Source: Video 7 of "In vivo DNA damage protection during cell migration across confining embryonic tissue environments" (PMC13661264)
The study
The authors film neural crest cells migrating through different tissue surroundings along the head-to-tail axis of zebrafish embryos, and ask how the nucleus, its envelope and its DNA fare during migration.

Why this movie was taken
It is part of the tests of nuclear envelope integrity. The embryo is Sox10::Kalta4;UAS-nls-emGFP, so neural crest cells express emerald GFP carrying a nuclear localization signal; its distribution between nucleus and cytoplasm is used as a proxy for envelope integrity. No perturbation is mentioned for this movie. It shows mid trunk neural crest cells (mid trunk is defined as somites 7-12) passing from the premigratory region, dorsal, to the migratory region between somite and neural tube. Single panel, greyscale, nls-emGFP only, maximum projection of a z-stack; anterior left, dorsal up. The clock (hh:mm:ss) runs from 00:00:00 to 02:09:00, probably one frame every 3 min. Scale bar 10 µm. A companion movie shows premigratory cells.

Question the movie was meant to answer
What shape does the nucleus have over time, and where is the nls-emGFP signal, in nucleus and cytoplasm, as the cell migrates?

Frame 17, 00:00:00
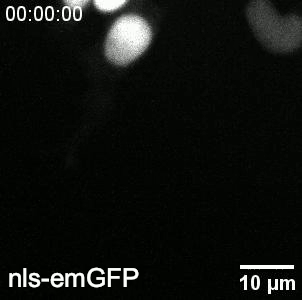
Trunk neural crest cells leave the premigratory cluster above the neural tube and migrate ventrally in the narrow space between neural tube and somite, where the nucleus, usually a cell's largest and stiffest organelle, has to follow the leading protrusion. In these Sox10-driven cells, importins carry nls-emGFP through the nuclear pores faster than it leaks back, so an intact envelope keeps it concentrated inside. A rupture would let it spill into the cytoplasm, and repair would allow re-import; mitotic envelope breakdown also releases it, so the two must be told apart by what follows. The movie asks whether passage into the migratory path deforms the nucleus or breaches that barrier.

At the start, the foremost nucleus sits just below other labelled nuclei at the dorsal edge. It is a smooth ovoid, roughly 9 by 10 µm, filled with reporter and sharply bounded, so its envelope appears to be holding. A very faint trace reaches some 15–20 µm ventrally, probably the cell's leading process with the little reporter normally left in cytoplasm; the cell seems to have extended before its nucleus moved. The path below holds no labelled nucleus yet. A posterior neighbour, dimmer probably through lower expression, already has a bent, kidney-shaped nucleus.

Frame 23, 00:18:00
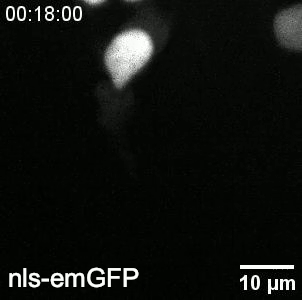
The foremost neural crest cell has begun feeding its nucleus into the migratory path, and the nucleus is deforming at its leading end. It stayed a smooth ovoid until about 9 min; by 12 min a blunt ventral nub had pushed out roughly 2 µm, and its shoulder then smoothed into the present teardrop while the tip barely advanced. The cytoplasm flares into a wider lobe just beyond the tip, which suggests a local constriction at the junction. Pulling from the cell front and squeezing from behind could each produce this taper.

The envelope appears to hold: the nucleus stays brightly filled to its tip, and the cytoplasm remains far dimmer. The lobe is slightly clearer than before, probably because more cytoplasm has gathered there, although a minor leak cannot be excluded. The faint trace does behave as a leading process: its long anterior-ventral arm faded by 15 min, and a thin one now points slightly posteriorly, so the cell re-aimed its front while its nucleus lagged. The posterior neighbour's bent nucleus, partly cut off by the field edge, has become compact and round, and its peak reporter signal has nearly doubled. It may be recovering from bending or rounding up before division.

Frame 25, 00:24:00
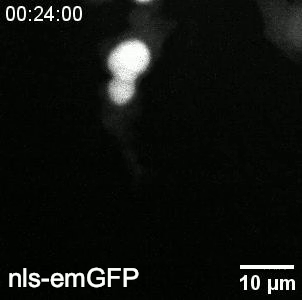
The leading neural crest cell is now passing its nucleus through the constriction: the front has re-expanded into a bulb about 5 µm wide, joined by a neck of roughly 4 µm to a rear lobe still 8 µm across. By 21 min the tip was a blunt finger. It then advanced faster, about 2 µm in 3 min, swelling as it entered the wider cytoplasmic lobe, while the rear also moved ventrally. This hourglass supports a local constriction, imposed by tissue or by the cell's own actomyosin; pulling and pushing remain possible. The envelope still appears to hold, since both lobes retain nls-emGFP and the cytoplasm around the leading process has not brightened.

In the posterior neighbour, by contrast, the reporter lost its sharp nuclear boundary by 21 min: its peak fell by half while the labelled area grew by two thirds. The abrupt spread, straight after the nucleus had rounded and brightened, probably reflects mitotic envelope breakdown, though rupture remains possible until daughters or re-import appear. It also shows what a real loss of the barrier looks like in this reporter, and nothing similar happens in the leader.

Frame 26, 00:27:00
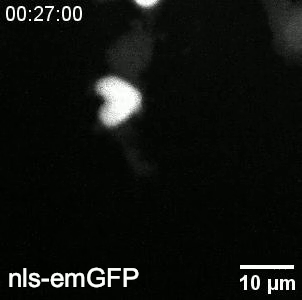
The leading neural crest cell has pulled or pushed the bulk of its nucleus through the narrow point in one rapid step. The rear edge of the nucleus advanced about 7 µm in 3 min and the front about 4 µm, so the hourglass collapsed into a compact, folded nucleus with a deep anterior cleft. The leading process tip barely moved, so the nucleus is catching up with an already extended front. Sudden release of the rear lobe fits stored elastic strain or actomyosin contraction behind it, but neither is visible here.

The cleft lies almost 5 µm ventral to the former neck. It may be the neck indentation carried along, a buckle formed as the rear caught up, or a new obstacle.

The envelope shows no clear breach: nls-emGFP remains concentrated in the nucleus. The dim body behind it is probably the cell's own rear cytoplasm. It already lay dorsal to the nucleus before the jump, still reaches toward a labelled cell at the dorsal edge, and has spread into the vacated space while scarcely brightening, so any leak must be small. The posterior neighbour remains diffuse, without daughters, so mitosis is still unconfirmed.

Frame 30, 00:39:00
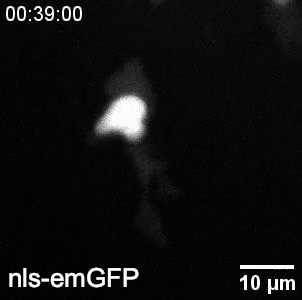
The leading neural crest cell has switched from moving its nucleus to extending its front. The leading process lengthens ventrally by about 13 µm while the nucleus advances only about 3 µm. A faint ventral arm appears by 33 min and ends in a wider lobe by 39 min, while a shorter posterior branch persists, so the cell may be testing two routes.

The anterior cleft closed within 3 min, making a fixed obstacle there unlikely and fitting a transient buckle or relaxing neck. After rounding up by 33 min, the nucleus forked by 36 min: one prong points anterior-ventrally, the other into the leading process. Pulling toward two protrusions or pressing against an obstacle could produce this.

The trailing cytoplasm reached the labelled cell at the dorsal edge until 30 min, parted from it by 33 min, then shortened and followed the nucleus, supporting its identity as the cell's rear. With nls-emGFP still nuclear and no cytoplasmic brightening, no rupture is evident.

The posterior neighbour regained a compact, bright region between 33 and 36 min as the haze around it dimmed, suggesting reporter re-import after about 12–15 min of dispersal. By 39 min only its ventral edge remains, at the dorsal limit of the field, so any daughter pair would be out of view.

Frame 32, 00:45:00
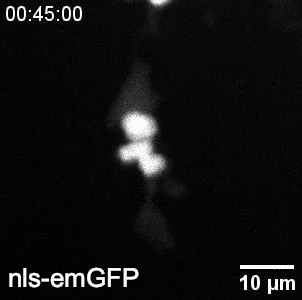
The leading neural crest cell has committed its nucleus to the ventral leading process, and the nucleus is squeezing through in lobes. By 42 min the ventral prong had passed a narrow point and swollen into a small bulb, while the anterior prong remained. By 45 min the anterior prong had withdrawn, leaving faint cytoplasm in its place, and the nucleus had three lobes: a rounded rear, a middle lobe with an anterior knob, and a tip near the leading-process fork. The front advanced nearly 7 µm, the rear only 3 µm, so the nucleus is being stretched and indented at more than one level, probably by tissue gaps or cortical actomyosin. The stationary process tip and lengthening tail fit forward pulling, but do not exclude pushing.

The seam behind the middle lobe could be a fold or tight neck; projection cannot prove continuity. Every lobe retains nls-emGFP without clear cytoplasmic brightening, arguing against major rupture or mitosis.

A follower's nucleus now appears dorsally. The posterior neighbour's re-formed nucleus has moved out of view across the dorsal field edge and its faint cytoplasm is fading from the field, so re-import was seen but not whether the cell divided.

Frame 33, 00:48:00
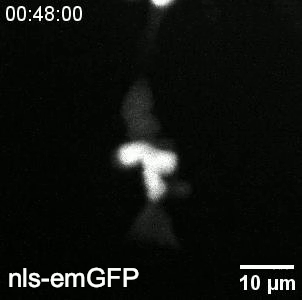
The leading neural crest cell has brought the rear of its nucleus through the upper narrowing in another rapid step, and a new tongue is entering the leading process. The rear edge advanced nearly 6 µm and the front more than 4 µm in 3 min. The round rear lobe disappeared into the rest, so the seam was more likely a neck or fold within one nucleus than a break between fragments.

The nucleus is now T-shaped. Its crossbar spans about 11 µm, with the anterior knob almost stationary and a posterior bulge enlarged, while a prong 3–4 µm wide fills what was a thin cytoplasmic stalk. Nuclear contents probably spread sideways where the opening ahead limited passage, although pulling toward separate cell branches could also contribute. The stalk can evidently widen to admit the nucleus.

The process tip holds position while trailing cytoplasm fills the vacated space. As the deformation peaks, the cytoplasm at both ends brightens modestly: the tail by about 15% and the broadening front lobe by about a third. Displaced cytoplasm thickening those regions could explain this, but a small leak would also reach both ends. The nucleus still holds almost all the nls-emGFP, so no major rupture is evident. The follower's faint ventral process is now longer.

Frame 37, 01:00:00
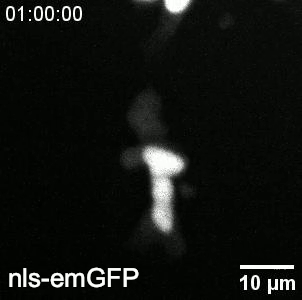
The leading neural crest cell is drawing its nucleus out of the side pocket and into the ventral process, turning the T into a long, lopsided strand. The prong advances about 6 µm, fastest in the first 3 min, while the rear edge moves less than 1 µm. The nucleus therefore stretches from about 11 to 16 µm, its prong staying 3–4 µm wide, as expected if a narrow channel limits its width. The anterior arm withdraws gradually, most in the last 3 min, leaving a faint cytoplasmic pocket. Material is probably flowing from arm to prong, which weakens the idea of sustained pulling toward that anterior branch; the posterior bulge still lags.

The process front advances only 1–2 µm and now forks around the approaching nuclear tip. The prong is dimmer than the rear, probably because it is thinner in depth. The cytoplasm at both ends stays raised until 54 min, then dims by about a fifth in the tail and a quarter in the front lobe by 60 min. That reversal fits cytoplasm redistributing as the nucleus elongates, or a small leak followed by re-import; the filled nucleus argues against major rupture. The follower's nucleus edges ventrally.

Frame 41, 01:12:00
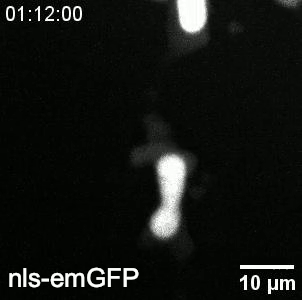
The leading neural crest cell is now transferring nuclear volume from rear to front while the nucleus as a whole hardly travels. Its front and rear each advance only 1–2 µm and its length stays near 16 µm, yet the crossbar collapses, mostly within 6 min, into a rounded rear about 5 µm wide, and the tip swells from 4 to over 5 µm. The neck between them, about 3.5 µm wide, stays almost stationary as the bulb ahead grows, supporting a local constriction that nuclear material passes through. Whether tissue or actomyosin forms it remains open.

Faint cytoplasm still marks both vacated side pockets, while the tail shortens by nearly 5 µm, so the cell's rear is closing up. This would suit contraction from behind, although the nearly static, forked front could still be pulling. No cytoplasmic compartment brightens, arguing against major rupture.

The follower broadened its thin process into a wide lobe by 01:09, as its rod-shaped nucleus began advancing, about 4 µm in 6 min.

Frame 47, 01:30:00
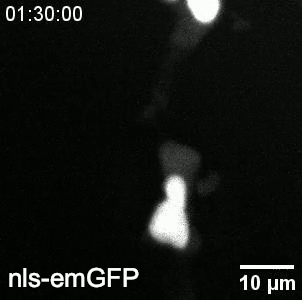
The leading neural crest cell resumes extending its front while it finishes passing nuclear volume through the neck. From about 01:21 a faint process, aligned with the posterior fork branch, becomes visible ventral to the nucleus and reaches the field edge, at least 10 µm ahead, by 01:24. The anterior fork branch fades, so the cell appears to have chosen one route.

The front of the nucleus has become the larger part. Its rear lobe narrows to about 4 µm as the front bulb widens to over 7 µm. The rear edge advances about 4 µm, mostly by 01:24, and the front only 2 µm; then transfer nearly stalls, leaving a small knob behind the neck. From 01:24 the bulb forms a posterior-ventral point toward the new process.

The tail and anterior pocket retract, gathering cytoplasm into a compact cap, consistent with rear contraction. The cap brightens by about a quarter, only to the level the tail reached near 54 min, probably because it thickens; front cytoplasm does not brighten, so major rupture is unlikely. A stub posterior to the nucleus, probably left from the abandoned posterior branch, swells into two lobes by 01:24.

The follower's thin process reaches about 15–20 µm ventrally by 01:18, toward the vacated path, while its nucleus slips back about 2 µm: extension and nuclear advance are again uncoupled.

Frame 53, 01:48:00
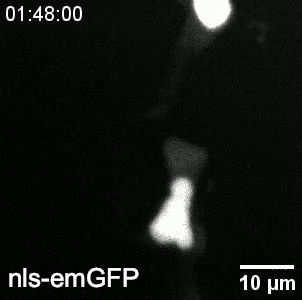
The leading neural crest cell holds its nucleus nearly in place while its leading process grows clearer out to the ventral field edge, so again the front is invested in while the nucleus waits. The nucleus meanwhile recoils. By 01:33 the rear knob had merged into a compact wedge and the nucleus had shortened from about 14 to 12 µm; it then lengthened again to over 13 µm as a rounded knob about 4 µm wide re-emerged. About 1 µm of the ventral slip at 01:33 was shared by the cap and the follower, so part was a shift of the surroundings, but the shortening was the nucleus's own. This reversal fits an elastic nucleus held between opposing forces, and shows that passage through the neck is not strictly one-way. The rear cap also re-extends slightly and turns angular, weakening the idea of steady rear contraction; a tethered or relaxing rear is possible.

The nuclear front splits into an anterior lobe and a posterior-ventral prong, with a notch between them, perhaps where it presses on an obstacle or is pulled two ways. The separate stub posterior to the cell has shrunk almost to nothing.

The cap has not brightened further and nls-emGFP stays nuclear, so the earlier brightening was more likely thickening than leak. The follower's nucleus advances only about 1 µm; its process still stops short of the leader's cap.

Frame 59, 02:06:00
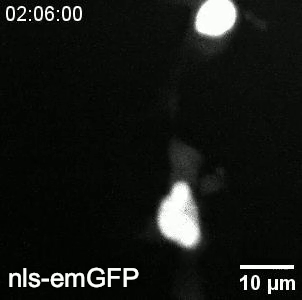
The leading neural crest cell still holds its nucleus in place as its leading process keeps strengthening ventrally, now about 5 µm wide where it leaves the field. The nucleus repeats the earlier cycle of shortening and recoil. The rear knob merged into the body as the rear edge advanced nearly 3 µm by 01:54, then re-emerged as a tapered tip by 02:03, slipping back about 2 µm; nuclear length went from 13 to 11 and back to above 12 µm. Unlike the first cycle, the follower's nucleus did not shift with it, which strengthens the case for opposing forces acting on an elastic nucleus. The rear cap narrows without its end advancing, which fits a tethered rear.

At the front, the anterior lobe draws in and the notch fills by 02:06, leaving one posterior-ventral point aligned with the process, so the cell seems to be settling on that route. A dimmer patch on the posterior side is probably a thinner or folded region. nls-emGFP remains nuclear and the cap does not brighten, so no major rupture is evident.

The stub posterior to the cap swells again at the same depth as before, so it is probably still the remnant of the old posterior branch, though another cell's process is possible.

The follower's long process thins from 01:57, is barely visible at 02:03 and faintly returns by 02:06, while its nucleus rounds and advances about 1 µm, so its nucleus does not simply follow that extension.

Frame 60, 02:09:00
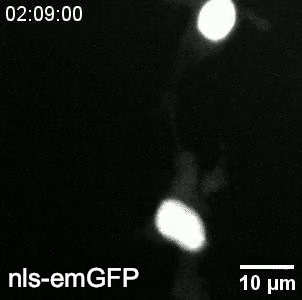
The leading neural crest cell pulls in its rear, and its nucleus takes up the rear knob a third time. The rear edge moves about 3 µm ventrally in 3 min while the front gains less than 1 µm, so the nucleus shortens by almost 3 µm into a compact bean tilted toward the posterior-ventral process. Given two earlier recoils, the movie ends too soon to call this passage final. This time the cap's dorsal end also advances about 2 µm, roughly half of which the follower's nucleus shares, so any tether may have loosened and rear contraction regains some support. Ventrally, the leading process is clearer than at any earlier time, continuing the investment in that route.

The dim patch on the nucleus has almost vanished, as expected for a thin or folded region. The cap dims rather than brightens, so repeated squeezing caused no evident major rupture; partial saturation of the nuclear signal could hide small losses.

The follower's nucleus elongates and advances about 1 µm as its process sharpens into a faint strand that now meets the leader's cap in projection. Followers are known to stay linked to leaders by dynamic contacts [PMC4893160], so this may be such a contact forming, although overlap at different depths is possible. The stub beside the cap persists, its owner still unclear.

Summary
A trunk neural crest cell extends a leading process between somite and neural tube, then forces its nucleus after it, while importins keep nls-emGFP inside as long as the envelope holds. The leader's nucleus began as a smooth ovoid (00:00), tapered at its front (00:12–00:18), became an hourglass (00:24) and jumped through a narrowing, its rear advancing about 7 µm in 3 min (00:27). The cell then lengthened its front by about 13 µm while the nucleus hardly moved (to 00:39). The nucleus forked, became T-shaped (00:48) and stretched to about 16 µm (01:00), withdrawing from a side arm as it entered the ventral process. From 01:00 to 01:30 nuclear volume passed from rear to front through a nearly stationary neck, fitting a local constriction. Nuclear progress then nearly stopped, but the cell did not: from about 01:21 a new stretch of leading process reached beyond the field, at least 10 µm ahead, and widened to about 5 µm by 02:00. Meanwhile the rear knob merged and recoiled twice before merging again into a compact bean (02:09), as the follower's process came to meet the leader's rear in projection. Whether pulling, rear contraction or both drove this is unresolved.

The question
The shape is answered clearly for one cell: ovoid (00:00), hourglass (00:24), folded (00:27), T-shaped (00:48), a stretched strand (01:00), knob and bulb (01:30), then a compact bean (02:09). Deformation was repeated and largely reversible. Localization is answered in part. Throughout, nls-emGFP stayed concentrated in the leader's nucleus, with dim signal in its tail, side pockets and leading process. The neighbour's abrupt dispersal at 00:21 shows what loss of the barrier looks like, and the leader never did this, so no major rupture is evident. At peak deformation (00:45–00:54) tail and front lobe did brighten modestly together, then dimmed by 01:00. Displaced, thickened cytoplasm is the simplest reading, but a small leak with re-import is not excluded. The cap's later brightening (near 01:30) only matched that earlier level, had no counterpart at the front, and faded. In the study's companion movie, cGAS-GFP stays out of a similarly lobed, T-shaped neural crest nucleus, which supports intact envelopes but in another cell. Partial nuclear saturation, 3-min sampling and projection could hide small or quickly repaired leaks.

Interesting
First, the nucleus and cell front advance in alternation, and the rear moves in jumps (00:27, 00:48). The front extended while the nucleus waited both before 00:39 and again after 01:21. Trunk neural crest cells are known to move in a saltatory manner [PMC4893160]; here force may build up until a constriction yields. I am confident of the pattern in this cell, not of its cause. Imaging myosin and actin with the nucleus, then cutting the process or the rear cortex by laser, would separate pulling from pushing.

Second, the nucleus shortens by about 2 µm and re-lengthens (01:30–01:48 and 01:48–02:06). It may be an elastic nucleus held between opposing forces. Confidence is moderate: part of the first slip was shared by the surroundings, and rotation in projection could contribute. Faster volumetric imaging of chromatin and envelope, with altered lamin levels, would test it.

Third, the posterior neighbour's nucleus rounded and brightened by 00:18, lost its reporter boundary by 00:21, and regained a compact bright region by 00:33–00:36 before moving out of view dorsally. Mitosis is more likely than rupture and repair, and the timing fits an M phase of about 0.6 h in these cells [PMC9129880]; confidence is moderate because no daughters were in view. A histone marker with an envelope or cGAS reporter, in a wider field, would decide.

